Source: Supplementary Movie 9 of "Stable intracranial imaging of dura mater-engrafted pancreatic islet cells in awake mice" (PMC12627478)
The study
The authors place isolated mouse pancreatic islets on the dura mater (outermost meningeal layer of the brain) of syngeneic C57BL/6J female mice, under a glass cranial window. After engraftment they image the islets by confocal microscopy in awake, head-fixed mice that can move their limbs in an air-floating cage, and study β-cell calcium activity.

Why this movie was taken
It is the recording without subcutaneous glucose (label "SC Control"), paired with a recording of the same animal on another day, under identical imaging settings, after subcutaneous glucose. Donor islets are from Ins1Cre:GCaMP3 mice, so only insulin-producing β-cells express the calcium sensor GCaMP3 (green, brighter when cytosolic calcium rises). One panel, a single confocal plane, 1 frame per second for about 60 min, shown at 20x real time. The clock is in minutes and seconds. Scale bar 50 µm. A text card opens the file. Whether a vehicle injection was given is not stated.

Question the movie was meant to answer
How does β-cell calcium signal behave over an hour of imaging in an awake mouse given no glucose?

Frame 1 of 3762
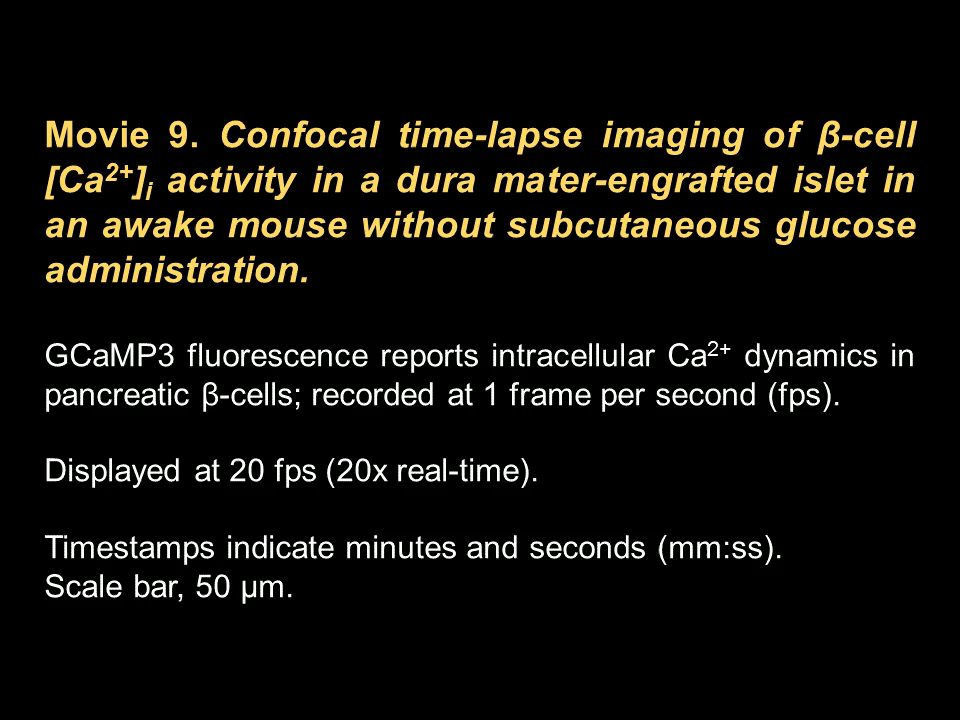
The system is a mouse pancreatic islet living on the dura mater, where it depends on host vessels for oxygen and for its reading of blood glucose. Its β-cells take up glucose and metabolise it. The rising ATP/ADP ratio closes K-ATP channels, the membrane depolarises, voltage-gated calcium channels open, and the calcium that enters triggers insulin granule release. Gap junctions of connexin 36 couple neighbouring β-cells, so in other preparations stimulated islets often fire in synchronised oscillations or waves, while below the glucose threshold coupling helps hold excitable cells quiet. In the living animal, nerve input, circulating hormones and signals from α- and δ-cells adjust this response.

Only β-cells carry GCaMP3 here, so the other islet cells, the vessels and the nerves will be unlabelled. The sensor reports cytosolic calcium, not insulin secretion itself. The recording asks what β-cells do over an hour without added glucose. That need not mean silence, because an awake mouse still has circulating glucose, and its level is not given; arousal and movement could also alter activity.

The opening frame is a text card with no tissue in view, so the β-cells' starting calcium state cannot yet be judged.

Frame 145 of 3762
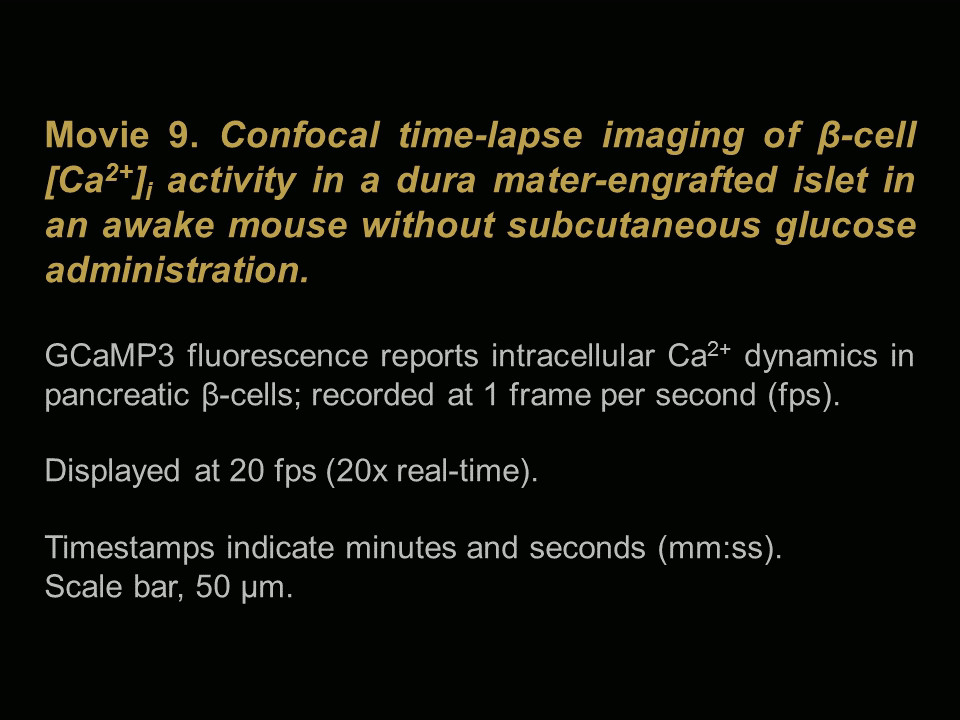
The islet's β-cells are still out of view, so this stretch shows nothing about their calcium: the text card is only fading out toward the recording, and its dimming is a title transition, not a fall in GCaMP3 signal. No recording time can be assigned to the islet until its own clock appears.

The card does set what the β-cells can reveal. Sampling once per second should resolve the slow oscillations, lasting tens of seconds to minutes, that coupled β-cells show in other preparations, and roughly follow faster bursts of several seconds. Individual action potentials, lasting tens of milliseconds, will be lost. Waves crossing an islet within a second or two, as reported elsewhere, would look nearly simultaneous, so apparent synchrony here would not by itself show where activity began.

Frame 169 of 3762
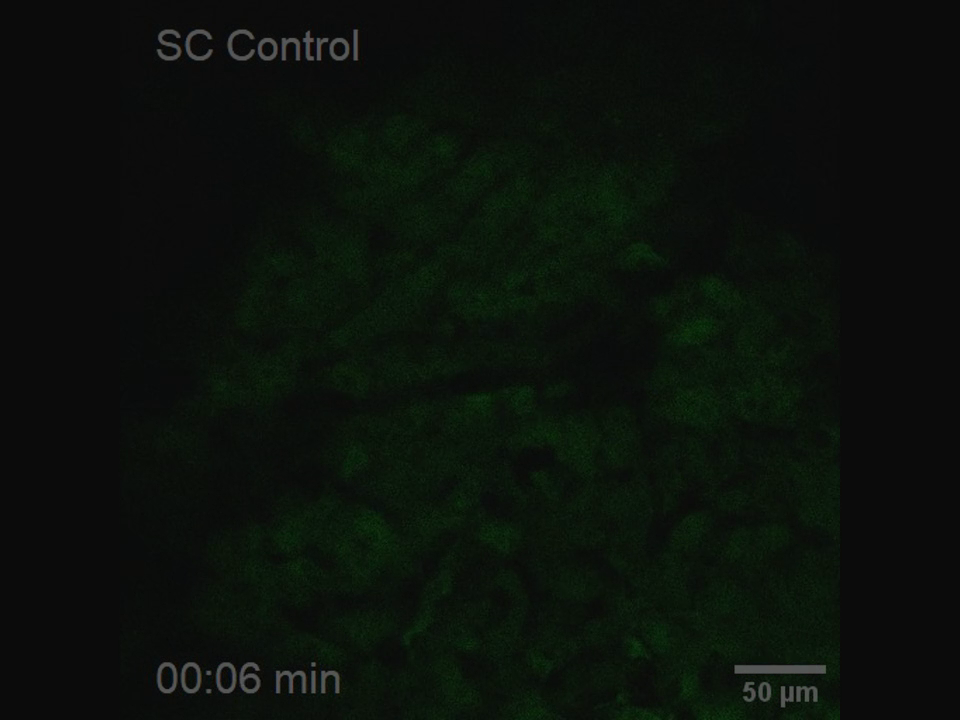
The engrafted islet's β-cells now come into view at 00:06, packed into a tissue more than 300 µm across that runs beyond the field, either one large islet or several fused together. Faint GCaMP3 signal fills most of it, as expected because the sensor fluoresces weakly even at resting calcium. The picture is still fading in, however, so this dimness cannot be read as low calcium.

Narrow unlabelled channels thread between the β-cell clusters, and one long cleft opens into a wider unlabelled area. These are probably host-connected vessels with their surrounding stroma, the route by which blood glucose would reach the β-cells, but α- and δ-cells or a seam between islets would look equally dark.

A few cells and small groups stand out modestly. One frame cannot tell raised calcium from more sensor or better focus; only change over time will, so no calcium event can be called yet.

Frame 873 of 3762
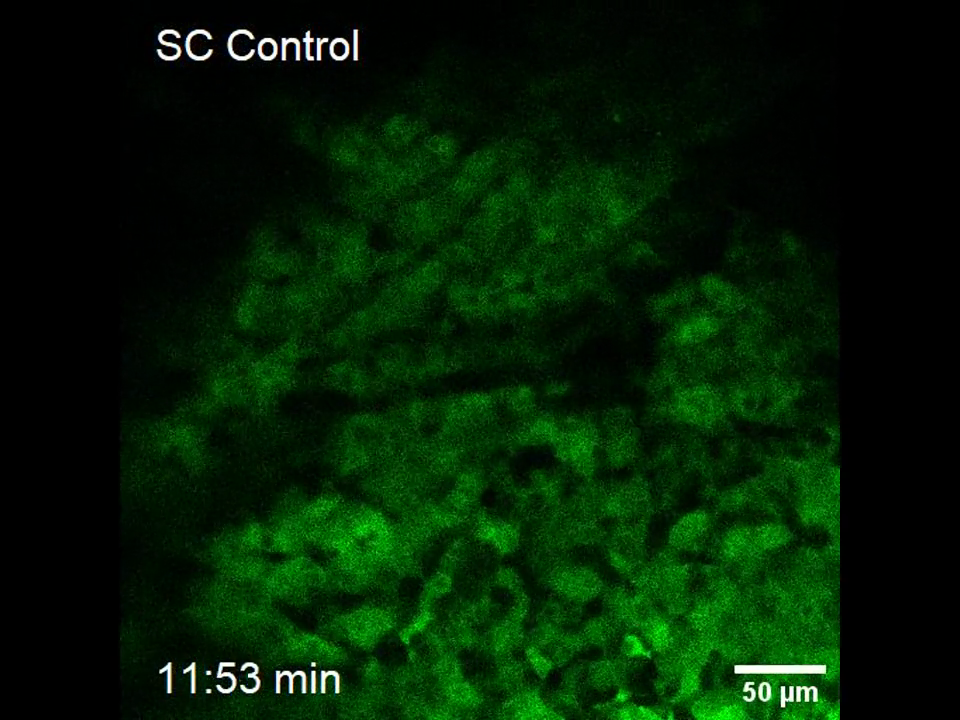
The β-cells are firing slow, tissue-wide calcium oscillations without added glucose, and have done so since the islet came clearly into view. GCaMP3 signal is high by 00:40, then rises again near 02:14, 04:47, 06:58, 08:52 and 11:04, so one cycle takes about two minutes. A partial rise at 04:18 collapses within about 15 s before the full burst, as if recruitment had failed. Cell outlines stay in register, so a focus shift is unlikely. Circulating glucose is probably high enough to drive rhythmic metabolism and K-ATP closure, with calcium entering while the cells are depolarised.

β-cells on both sides of the cleft rise nearly together, which suggests connexin 36 coupling, though shared glucose, hormonal or nerve input could align separate islets. They do not fall together: at 11:53 the β-cells above the cleft are near baseline while many below it stay raised, especially those farthest from it. This argues against a uniform illumination change and suggests regional differences in repolarisation.

One cell in the side lobe flashes at 10:08 while its neighbours are low, and is dim by 10:22, so coupling does not silence every cell.

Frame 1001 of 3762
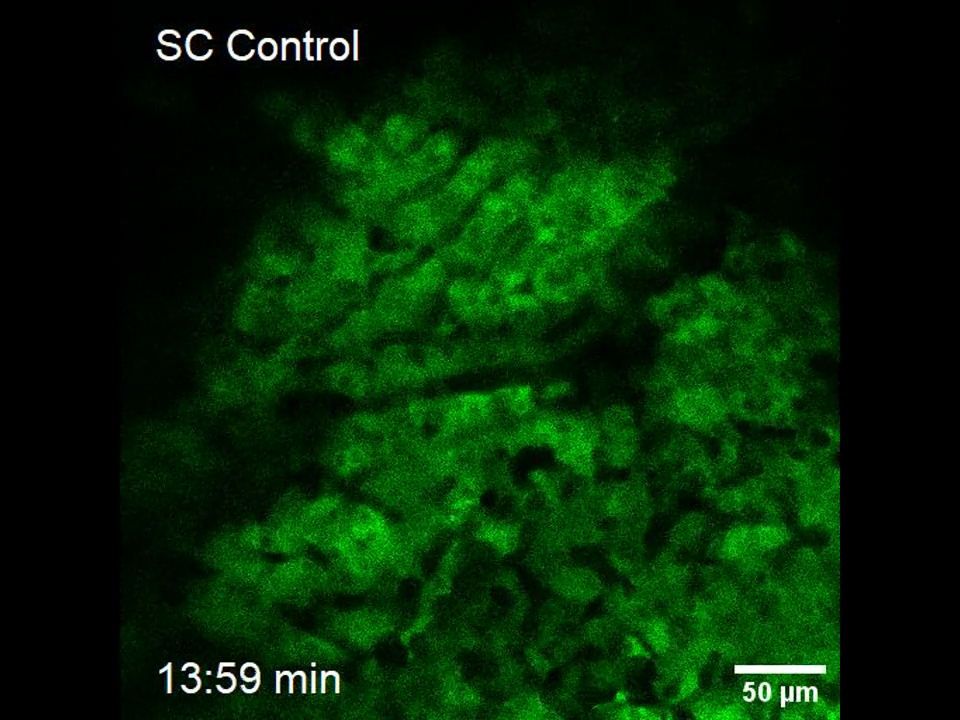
The β-cells complete one calcium cycle and fire the next. The regions below the cleft, which had stayed active longer, decline by 12:14, and the whole islet is quiet at 12:35, probably because K-ATP and calcium-activated potassium channels repolarise the cells while pumps clear calcium.

At 12:56 the β-cells farthest below the cleft have risen most, those along its lower edge and in the side lobe are beginning to rise, and those above it remain at baseline. By 13:17 GCaMP3 signal is high throughout. This suggests that activity starts deep below the cleft and recruits the upper region within about 20 s, through coupling or through separate responses to a shared signal. The roughly two minutes since the last rise supports that period, so glucose-driven metabolic oscillation remains the likeliest pacemaker.

By 13:59 the upper β-cells and those along the cleft's edge are still active, but the cells farthest below it and the upper flank away from the side lobe have fallen to about half their peak. The tissue stays in register, so this is probably the start of repolarisation, with the early-rising deep cells among the first to leave.

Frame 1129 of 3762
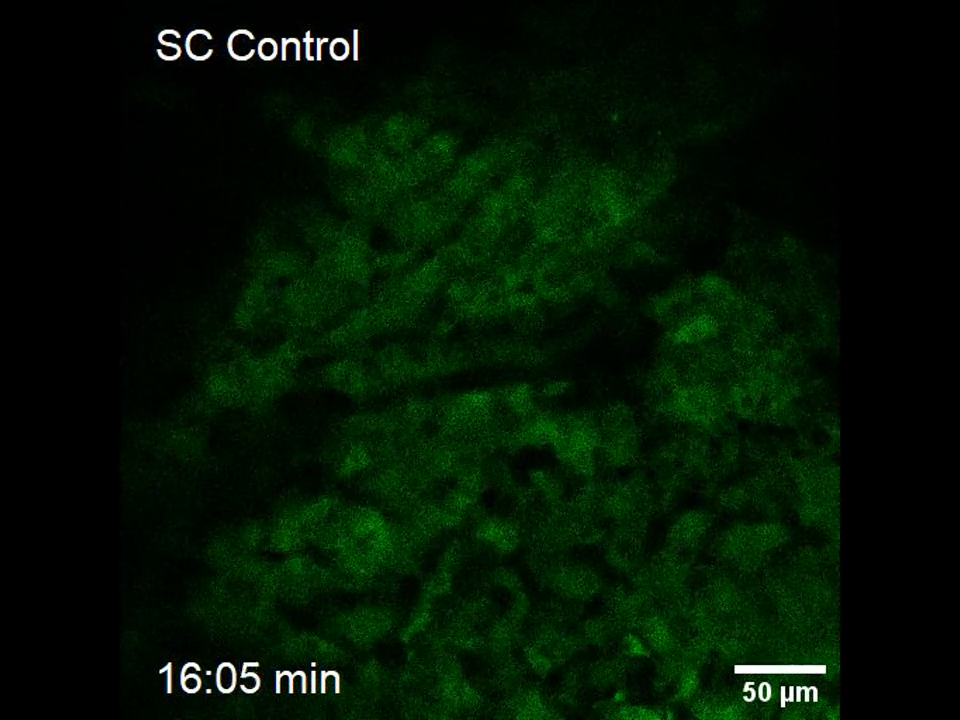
The β-cells run another full calcium cycle, so without added glucose the islet is repeating a sustained rhythm. GCaMP3 signal falls across the tissue between 13:59 and 14:20, stays low at 14:41, is raised everywhere by 15:02, peaks near 15:23 and is low again by 16:05. Onsets remain about two minutes apart, with the active phase lasting roughly 50 s. Each return to a similar quiet level suggests that repolarisation and calcium clearance keep pace with entry, which fits glucose metabolism repeatedly opening and closing K-ATP channels.

The β-cells farthest below the cleft are already rising at 14:48, while those above are still at baseline and catch up over about 20 s, which supports the earlier lead from below. By 15:44 the side lobe has nearly switched off and the upper cells next to it are fading, while the opposite flank stays active on both sides of the cleft. Here the fall starts at the lobe and not where the rise started, so onset and repolarisation follow different orders.

One cell at the upper region's margin is bright from about 14:06 to 14:41 as its neighbours rest, having also fired among active neighbours at 11:25.

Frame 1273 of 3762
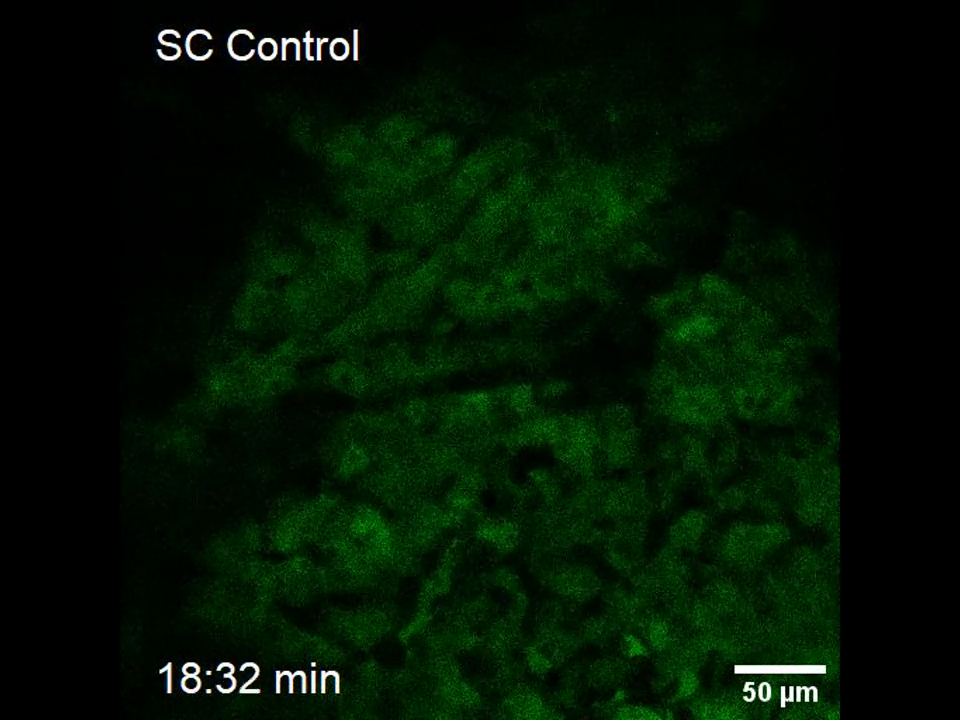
The β-cells fire another complete calcium cycle, and this one begins in a few cells before spreading to the whole tissue. GCaMP3 signal is lowest at 16:33. By 16:54 one cell on the cleft's lower edge and scattered cells deeper below it stand out, while the β-cells above have risen about half as much. All regions are high at 17:15 and 17:43, and low again by 18:32. This third onset led from below strengthens the idea that the most excitable cells sit there. They may reach threshold first as K-ATP channels close and then pull coupled neighbours along, but earlier arrival of a shared signal would look similar.

Onsets remain about two minutes apart, consistent with a steady metabolic pacemaker. At 18:04 the upper β-cells and side lobe are close to baseline, while many below the cleft remain moderately raised. This resembles 11:53 and differs from the previous cycle, so the lead in onset appears more consistent than the order of repolarisation.

The upper margin cell fires again from about 17:15 to 17:50, this time while its neighbours are active.

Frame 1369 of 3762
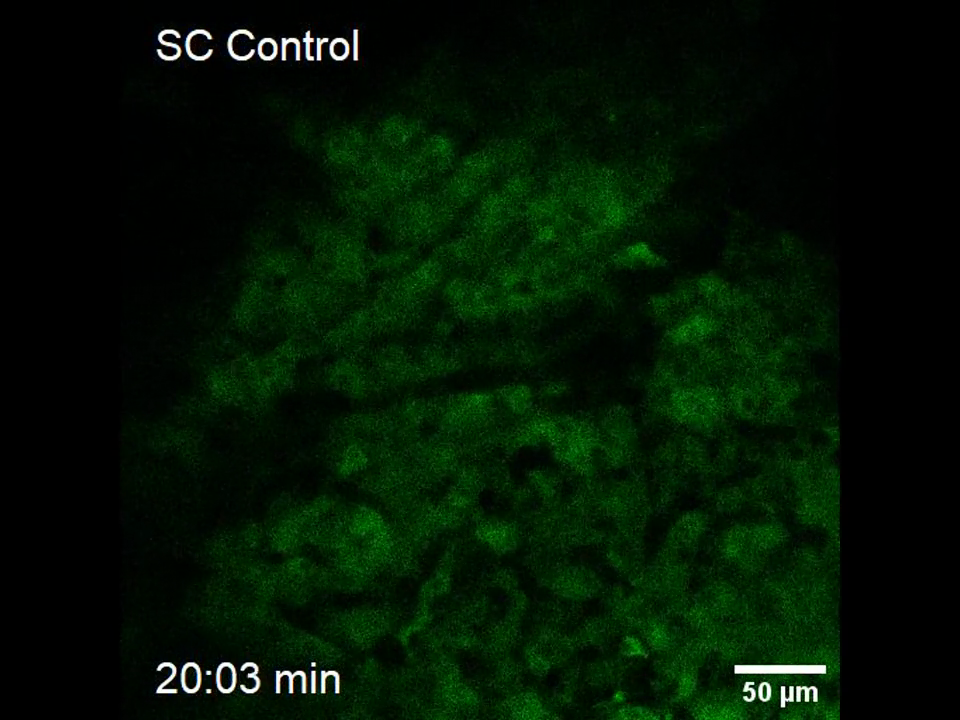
The β-cells fire another calcium cycle, this time switching off progressively from one flank of the tissue to the other. GCaMP3 signal stays low from 18:32 to 19:00, is high everywhere by 19:21 and is back near baseline by 20:03. At 19:07 the cells farthest below the cleft are again ahead, by only a few seconds. The rise comes slightly more than two minutes after the last onset, still consistent with a metabolic pacemaker.

At 19:49 β-cells on the flank far from the side lobe have dimmed on both sides of the cleft, while the side lobe and the cells nearest it remain active. The cleft therefore does not set the order of repolarisation here; local differences in K-ATP conductance or metabolism, only partly evened out by coupling, may do so.

The upper margin cell, faint at 19:35, brightens at about 19:42 and is still bright at 20:03 as its neighbours go quiet. Its recent firings began near 14:06, 17:15 and 19:42, across both active and quiet phases of the tissue, so it probably follows its own slower rhythm and is only weakly coupled; stable neighbouring outlines make a focus change less likely.

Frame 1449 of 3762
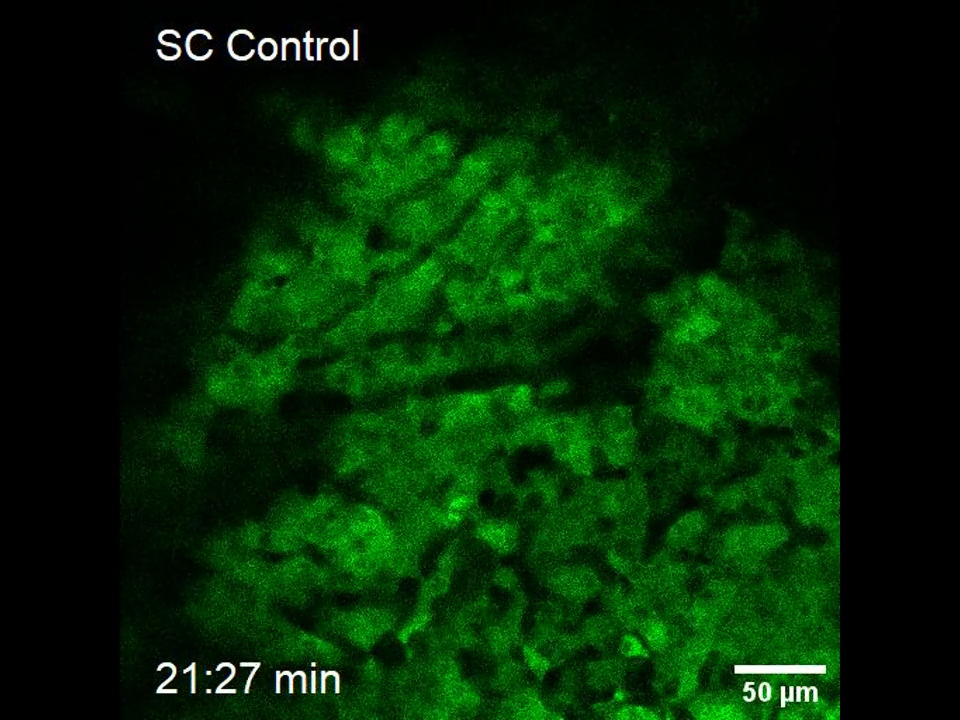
The β-cells rest briefly and then fire another calcium cycle, again without added glucose. GCaMP3 signal sinks to its low near 20:31, edges up by 20:45, is high in most cells by 20:59 and peaks in the upper region around 21:13. This onset comes about 100 s after the last, following a longer gap, so the metabolic pacemaker probably varies somewhat from cycle to cycle.

At 20:45 one cell on the cleft's lower edge stands out, but the upper flank away from the side lobe is rising as fast as the deep cells below the cleft, which weakens the idea of a fixed lead from below. The side lobe, an early riser at 12:56, now lags: it is still climbing at 21:13, and stays bright at 21:27 as the upper cells ease slightly. The leading region may therefore shift with local metabolic or excitability state.

The upper margin cell is dim by 20:17 and does not join this rise, which fits its own rhythm and weak coupling.

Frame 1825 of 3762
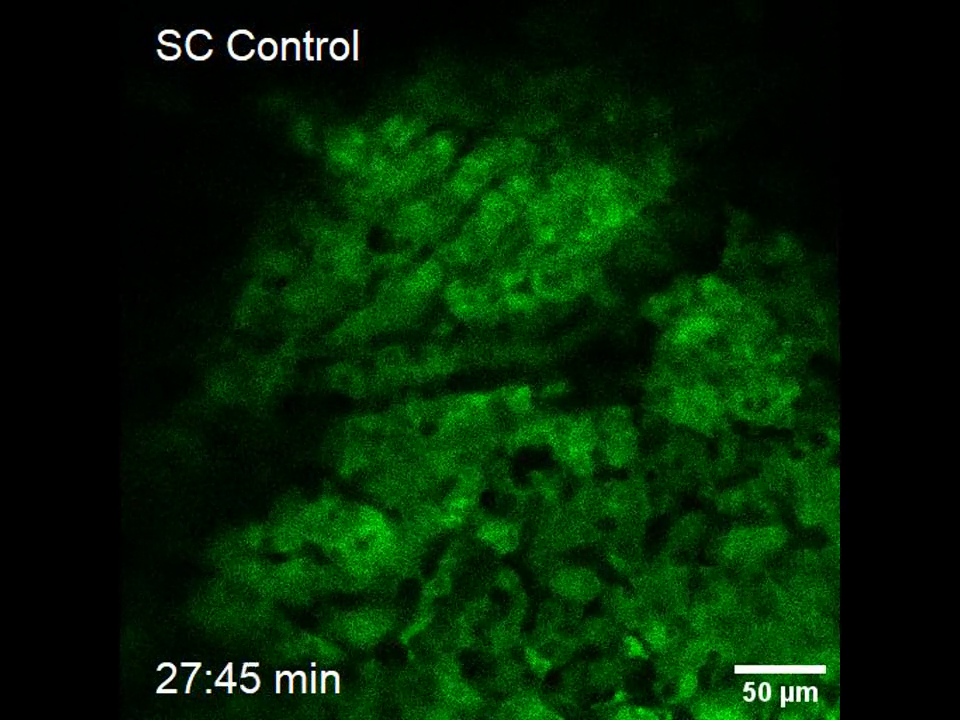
The β-cells are still cycling without added glucose, with full bursts rising near 22:53 and 24:47 before this one. GCaMP3 signal is falling at 25:39, stays low from 26:00 to 26:42, rises throughout by 26:56 and peaks around 27:24. The three onsets since 20:52 are each about two minutes apart, so the metabolic pacemaker has been steady.

By 27:45 β-cells on the upper flank far from the side lobe are dimming, while the side lobe, the upper cells nearest it and the flank below the cleft stay active. This partly repeats the pattern at 19:49, when the flank dimmed on both sides of the cleft, so the upper flank may tend to repolarise early, perhaps through stronger K-ATP conductance.

The upper margin cell is bright from about 22:25 to 22:50 and again from about 25:40 to 26:14 while its neighbours are quiet, then fades by 26:28. Its return at the same place and with the same shape supports weak coupling over loss from focus, and its gap of just over three minutes is again longer than the tissue's cycle.

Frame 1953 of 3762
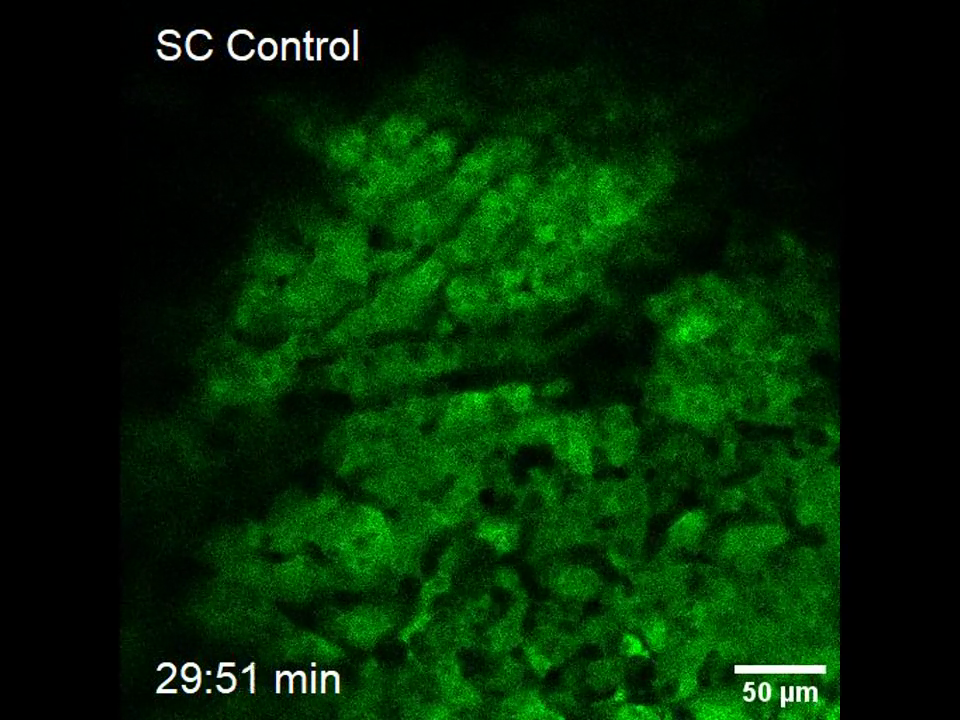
The β-cells finish one active phase, rest and fire again, so the unstimulated rhythm persists near the half-hour. GCaMP3 signal is low by 28:06, stays low through 28:48, is rising throughout at 29:09 and is high at 29:30 and 29:51. This onset comes a little over two minutes after the last, still consistent with a metabolic pacemaker.

At 29:09 one cell on the cleft's lower edge again stands out, and the β-cells farthest below the cleft are the most advanced, having started by 29:02. The upper flank far from the side lobe is slightly ahead of the lobe, and the upper cells nearest the lobe catch up by 29:44. The flank below the cleft climbs last. The order suggests a phase gradient, with local excitability or metabolism probably setting which cells reach threshold first and coupling carrying the rest along within several seconds.

The upper margin cell brightens at about 28:48 in the quiet phase, persists at 29:09 and is dim once its neighbours are fully active. This too fits a rhythm of its own with weak coupling.

